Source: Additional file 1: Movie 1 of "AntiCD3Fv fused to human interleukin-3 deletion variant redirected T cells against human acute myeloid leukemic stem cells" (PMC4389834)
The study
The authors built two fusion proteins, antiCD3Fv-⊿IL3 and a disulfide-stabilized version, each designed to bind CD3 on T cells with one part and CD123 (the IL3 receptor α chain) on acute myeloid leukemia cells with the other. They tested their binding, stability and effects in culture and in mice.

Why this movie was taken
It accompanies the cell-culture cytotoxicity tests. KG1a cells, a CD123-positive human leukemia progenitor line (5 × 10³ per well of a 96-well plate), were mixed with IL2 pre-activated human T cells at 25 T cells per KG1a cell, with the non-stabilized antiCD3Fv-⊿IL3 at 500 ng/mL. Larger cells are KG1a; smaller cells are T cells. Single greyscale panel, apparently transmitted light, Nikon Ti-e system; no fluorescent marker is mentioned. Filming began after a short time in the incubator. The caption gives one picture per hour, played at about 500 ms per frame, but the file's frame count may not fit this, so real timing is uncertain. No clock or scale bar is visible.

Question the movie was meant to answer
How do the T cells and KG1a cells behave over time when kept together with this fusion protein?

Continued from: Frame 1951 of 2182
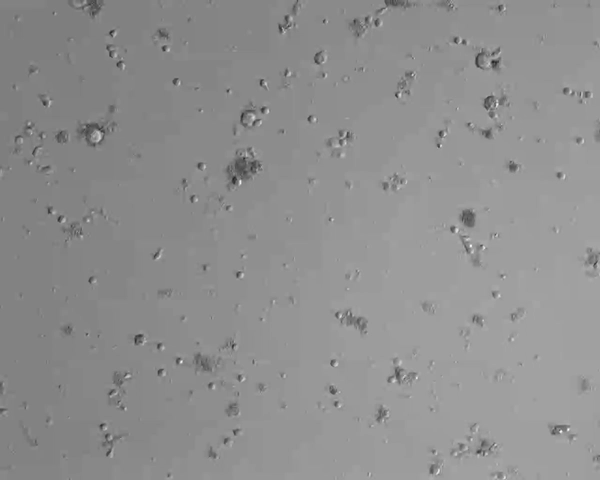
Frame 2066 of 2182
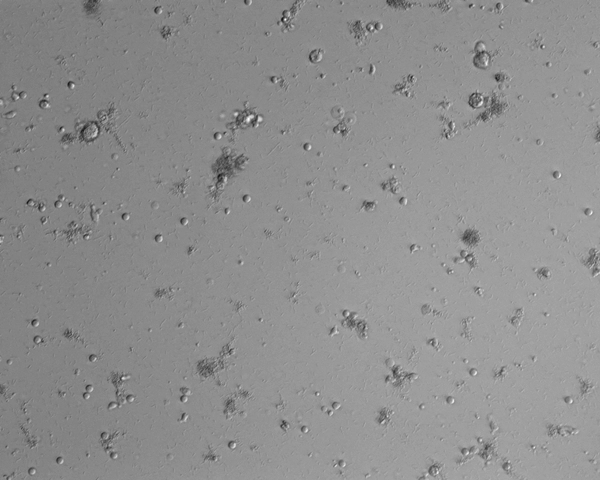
A long-resisting leukemia cell near the upper centre has probably died, so its repeated recoveries were not permanent resistance. The smooth, round KG1a cell, flanked by small cells, is first replaced by an irregular pale cluster, then by a bright, knobbly one. This fits apoptotic break-up after prolonged T cell contact, although detachment from the debris is possible and the lethal hit was not captured.

The large upper-right KG1a cell sheds or loses the lobed material on its side and rounds up, now with a small cell, probably a T cell, capping its top. The one below stays whole with a scalloped margin, but small dark tufts around it build up within two steps into a fuzzy mass as wide as the cell and lying against it. Debris sticking together or microbial growth could produce such a mass, and either could trap or stress the cell.

Near the centre, two pale bodies beside a cluster of small cells thin into larger, fainter balloons, suggesting leaky membranes and secondary necrosis. Small cells still change neighbours. Fine rod-like particles fill the background; debris and bacteria cannot be told apart here, and bacteria would confound late deaths.

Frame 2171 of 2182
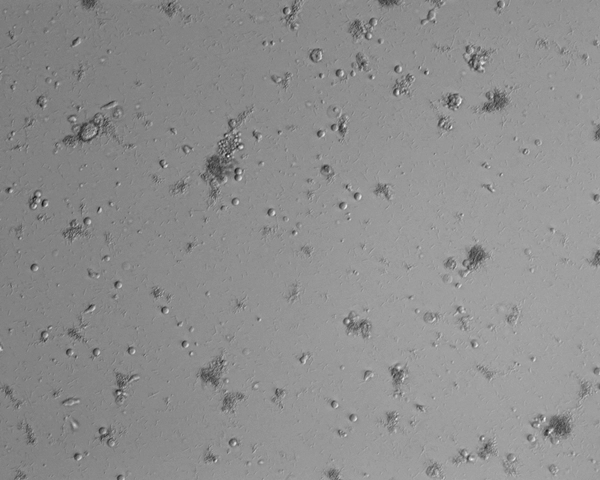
The large upper-right KG1a cell has finally died. Last seen round with a probable T cell capping its top, it is a knobbly cluster by the next distinct picture and stays one. Contact followed by abrupt break-up fits T cell-induced apoptosis, though delivery of the lethal hit is not visible. The scalloped cell below it first looks pale and round against the dark debris, then a rounded, knobbly body lies apart from that debris. It had a scalloped margin before, so its death is possible but not established. The left-hand KG1a cell, present and intact since the first picture, remains whole among small cells, and a smaller smooth cell near the top, probably KG1a, has also lasted throughout.

Several T cells are elongated, so some are probably still crawling. On the central residue, a cobbled cluster probably marks apoptotic bodies collecting there.

At the lower right, a dark mass appears out of focus, then sharp, as if a floating aggregate settled. That favours drift over local lysis for the similar mass that appeared earlier right of centre. The rod-like particles persist, so contamination still cannot be excluded as contributing to these late deaths.

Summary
The fusion protein is designed to tether CD3 on T cells to CD123 on KG1a cells. In other bispecific systems, such bridging triggers perforin and granzyme release without normal peptide-MHC recognition. The picture changes every 50 frames, so the movie holds 44 distinct pictures, or about 43 hours if they are truly hourly.

KG1a cells began mostly round, with some already damaged. They then died one by one, smooth cells turning into knobby clusters within one or two pictures, as in apoptosis (from the second picture, about 1 h, and through the central group by frame 336, about 6 h). Older remains became ghosts and granular residue, fitting secondary necrosis. T cells kept changing shape and neighbours, and many contacts ended without visible killing. By eye, intact KG1a cells fell from about 30 at the start to about 13 at 12 h, 9 at 23 h and two or three at the end. Late deaths were fewer mainly because few targets remained; the fraction lost per hour did not clearly slow, though cells drift in and out of view. Long-resisting targets were lost near 27 h, probably 40 h, and 42 h. One large KG1a cell and one smaller cell, probably KG1a, stayed whole from first picture to last.

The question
T cells search, touch KG1a cells briefly or repeatedly, and move on, while most KG1a cells die individually over the movie. Comparing frames 1, 636, 1151 and 2171 shows the loss of intact targets. Frames 736–816 give the best contact-then-death sequence, and frame 2171 another, while frames 1316–1416 include deaths without obvious prior contact.

The movie answers the question partly. It describes the behaviour well, but cannot show that the fusion protein causes it: there is no matched culture without the protein, no T-cell-free control, and no death, synapse or CD123 marker. The paper's second movie, with the disulfide-stabilized protein, shows similar deaths, but is not a control. Pre-activated T cells may also kill nonspecifically. Hourly sampling hides contact durations and lethal hits.

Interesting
First, fewer T cells are visible than the stated 25:1 implies: frame 1 shows roughly 70–80 small cells for about 30 intact large ones, under three to one. I am fairly sure of this for this field. T cells may be unevenly distributed or lost before filming. Tiled imaging with labelled T cells would give the local ratio and test whether it predicts killing.

Second, some KG1a cells grew ragged margins or deformed, recovered, then died much later, and at least one never died. Attachment and detachment of cells and debris would look the same; my confidence in sublethal damage is low to moderate. In solid-tumour cells, T cells can kill by adding up sublethal hits that are otherwise repaired, with damage fading over about an hour, whereas B lymphoma cells die in a yes/no way [PMC8410835]; which rule KG1a follows is unknown. Low CD123 is not an obvious explanation, since KG1a is reported to express it highly [PMC9663847], but single cells may differ. Calcium and caspase reporters, dye entry and CD123 staining, filmed every minute or two, could separate damage accumulation from resistance.

Third, fine rod-like particles are scarce in frame 1 and rise steadily, about fourfold by frame 636 and nearly twentyfold by the end, alongside late dark fuzzy aggregates. The second movie shows the same rise, so it is not peculiar to this well. The gradual, non-explosive increase argues against freely multiplying, fast-growing bacteria and suits accumulating cell debris, but slow growth or settling cannot be excluded, and contamination could itself kill cells. Gram staining, plating, 16S PCR and filmed medium-only wells would test this.

